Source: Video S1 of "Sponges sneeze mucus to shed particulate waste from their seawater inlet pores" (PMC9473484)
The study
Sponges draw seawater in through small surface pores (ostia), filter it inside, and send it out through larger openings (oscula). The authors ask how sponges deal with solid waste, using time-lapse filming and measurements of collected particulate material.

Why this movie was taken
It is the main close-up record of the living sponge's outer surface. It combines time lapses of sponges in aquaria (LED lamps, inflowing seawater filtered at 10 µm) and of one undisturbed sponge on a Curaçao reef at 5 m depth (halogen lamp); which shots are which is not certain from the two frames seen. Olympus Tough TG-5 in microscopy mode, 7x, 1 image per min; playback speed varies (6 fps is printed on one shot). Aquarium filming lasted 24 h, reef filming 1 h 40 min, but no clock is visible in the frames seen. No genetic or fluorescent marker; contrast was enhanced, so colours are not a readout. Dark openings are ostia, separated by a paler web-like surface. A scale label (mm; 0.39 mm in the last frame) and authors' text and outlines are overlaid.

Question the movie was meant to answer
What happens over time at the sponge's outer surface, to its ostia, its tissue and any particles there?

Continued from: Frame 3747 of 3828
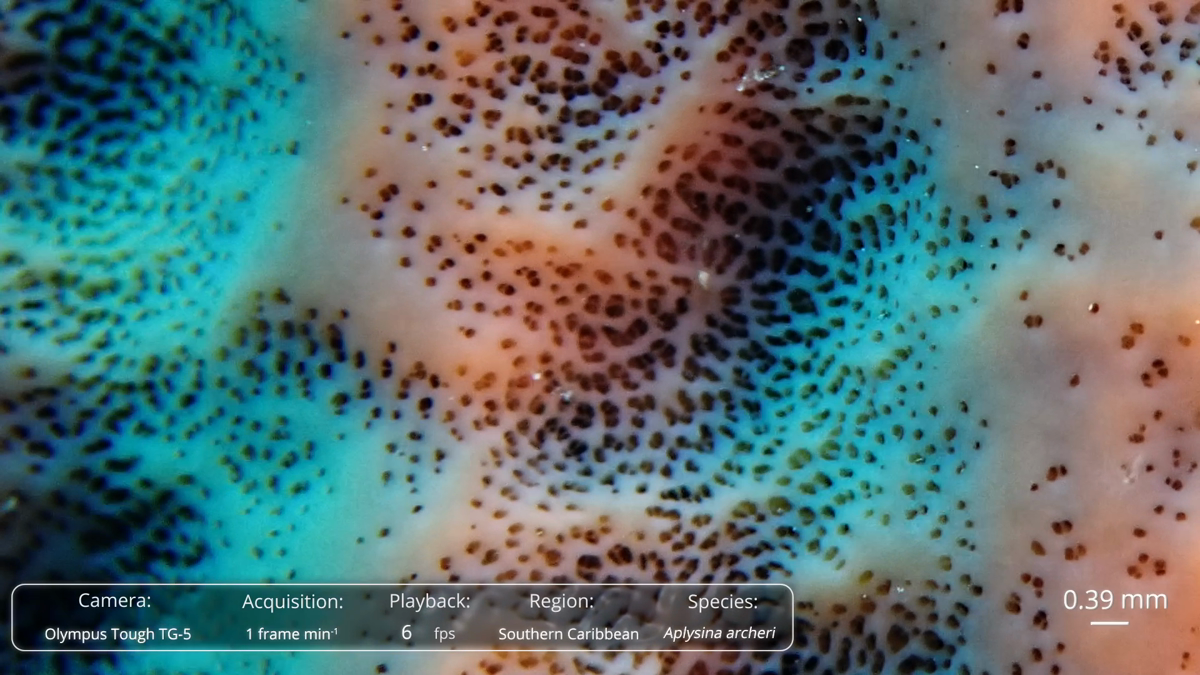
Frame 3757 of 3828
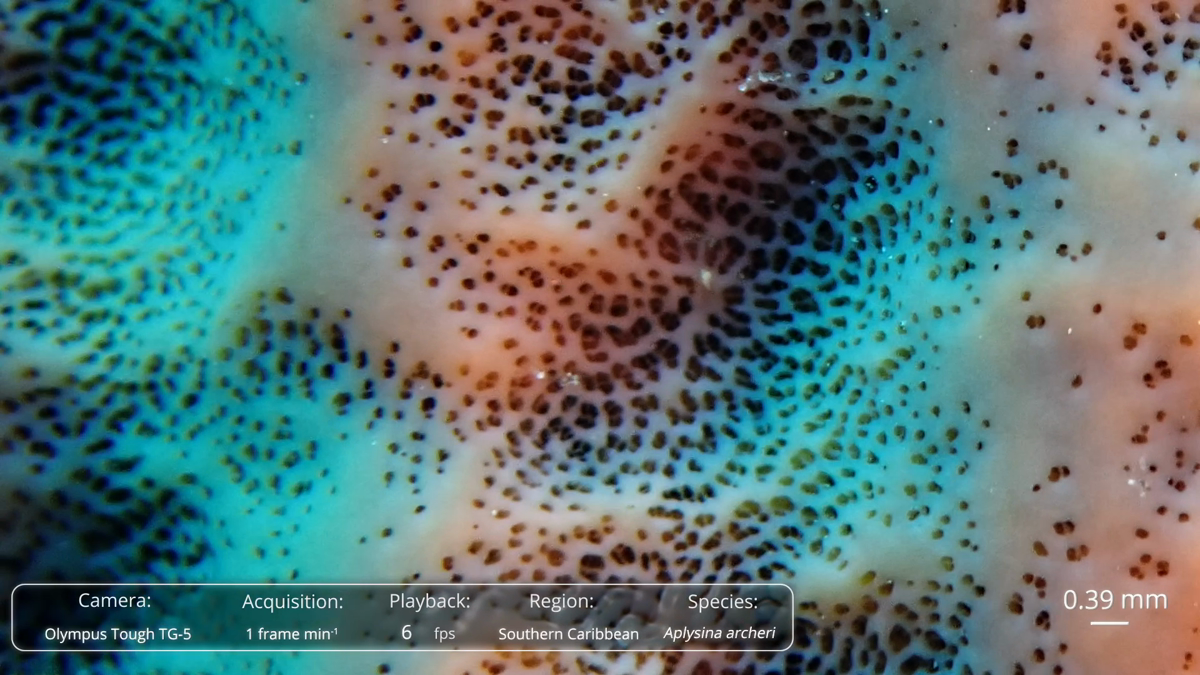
The reef sponge is still relaxing slowly while release and transport restart. Its ostia widen only slightly over two or three minutes and remain at roughly four fifths of their pre-sneeze open area, so the pinacocytes probably still hold some tension. The brief darkening of the outer slopes is a lighting change, since the pores keep their arrangement through it.

The clearest event is on the far flank. The grain in the mouth of the isolated ostium leaves it and creeps off across smooth, pore-poor tissue, about 0.1 mm per minute, the pace of grains in the earlier loading phase. Its ostium is left empty and open. A pore that was empty, then held a grain, then lost it outward is the best support so far for release against the inflow, although a grain that had landed there could leave in the same way. Mucus is probably the carrier, since the grain moves steadily without being drawn back. Fine specks also look slightly more numerous over the hollow's outer slope.

The thread and the cluster below the hollow stay put, while the far-flank piece changes shape but remains attached.

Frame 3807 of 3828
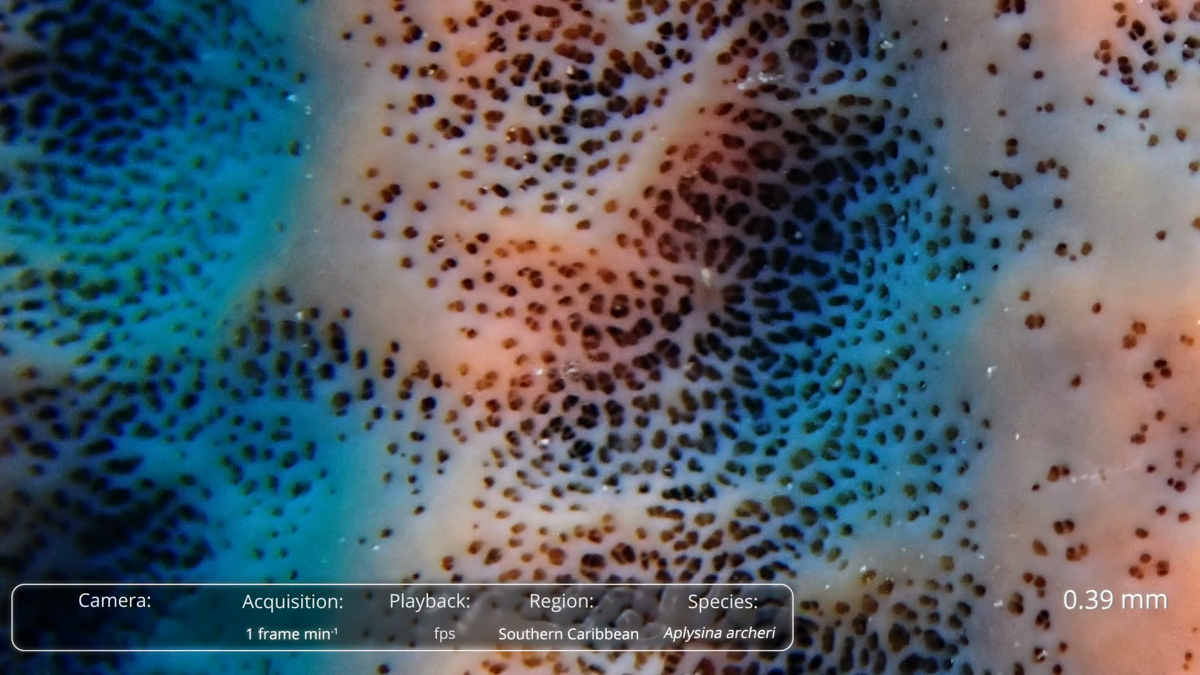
The reef sponge loads its surface with fresh waste, the step that preceded the earlier sneeze, before its intake sieve has fully recovered. Over about twelve minutes its ostia widen by only about another 5 per cent, reaching roughly 80 to 87 per cent of their pre-sneeze open area. The pinacocytes are therefore probably still relaxing, and full pore opening is not needed for loading. The lighting change on the outer slopes does not alter the pore arrangement.

Meanwhile, bright grains become clearer and more numerous along the borders of the pore-poor tissue, on the near saddle and the far ridge, as in the earlier loading phase. Several new grains also sit in or at dark ostia of the crowded field, as expected if pores are releasing them. This strengthens the case for renewed release and mucus transport, though pieces settling from reef water could still contribute.

On the far flank, a thin beaded strand now lies where the compact piece was. If it is the same material, mucus was probably drawn out by transport or current. The thread above the hollow stays put. The shot is fading out before another contraction, so whether this load triggers one is not shown.

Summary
*Aplysina archeri* filters seawater through a living sieve of ostia. It cleans that sieve by surface transport, probably in mucus, and by whole-skin contraction. In the annotated first shot, presumably in an aquarium, specks crept past open ostia at about 40 µm per minute (frames 1917–2302). They converged on thick, pore-poor tissue, merged and formed stringy clumps (2202–2477). The skin then closed within about five minutes. Waste, including a tethered clump that swayed in the water, stayed on through tight closure; what remained in view then vanished within a minute or two as reopening began (2477–2632). This shot is a titled slow repeat; earlier, faster runs show the same patch contracting about every 200 minutes (near frames 1000, 1370 and 1770).

The reef sponge showed the same order: loading while open, contraction, clearing, then slow relaxation (2762–2842, replayed at 2932–3177 and 3177–3807). These are repeats of one event. Image steps show that the movie runs at 24 frames per second. Loading before the sneeze was followed for about 40 minutes; closure took about 7–10, clearing 3–4 and reopening more than 40, reaching only about 80–87 per cent of the earlier open area. Specks accumulated again meanwhile. Pinacocyte actomyosin probably drives contraction; the transport motor is unseen.

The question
The movie answers it largely. It clearly shows ostia narrowing and reopening across the surface, tissue rising into mounds or crests, and particles moving, aggregating and then mostly disappearing around contraction. Frames 1952–2302 show transport, 2202–2477 aggregation, and 2477–2632 the first contraction and clearing; 2842, 3092 and 3417–3747 show the reef cycle. Emergence is supported several times: grains appear at ostia and then move away without being drawn in (1952–2192, 3235–3396), most clearly at an isolated pore that was empty one or two images earlier (3739–3760). Their internal origin is still not seen. Lift-off falls between images, but loose pieces more than a millimetre off their lane (3627) make detachment very likely. Mucus appears only indirectly, as strands, and pumping is not measured.

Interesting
1. Particles favour borders of pore-poor ridges, in both sponges, and a clump and a cluster in the aquarium moved in opposite directions at once (2381–2388), so one uniform current cannot explain them. These ridges may be standing waste lanes where weak local suction spares mucus. I am fairly confident of the pattern, less of the cause. Outer cilia are an unlikely motor, since among sponges they are reported only in homoscleromorphs [PMC12626907]. Track added beads while mapping flow and mucus, with pumping and external current varied separately.

2. Grains stalled for about nine minutes as the ostia closed, then crept on at half pace or less before vanishing (2507–2570). Transport and contraction may share control, or tension may change mucus flow. Confidence is moderate, from one close-up event. Image faster with mucus stain and surface-cell labels, and compare transport when contraction is pharmacologically blocked.

3. Shedding is selective: a thread and a cluster survived the reef sneeze, while the far-flank piece later resembled a drawn-out strand (3807). Snagging or stronger mucus adhesion could explain this. Confidence is moderate for persistence, low for mechanism, because the replays are not independent. Place beads of different size and stickiness on lanes and pore fields, and score retention over many sneezes.

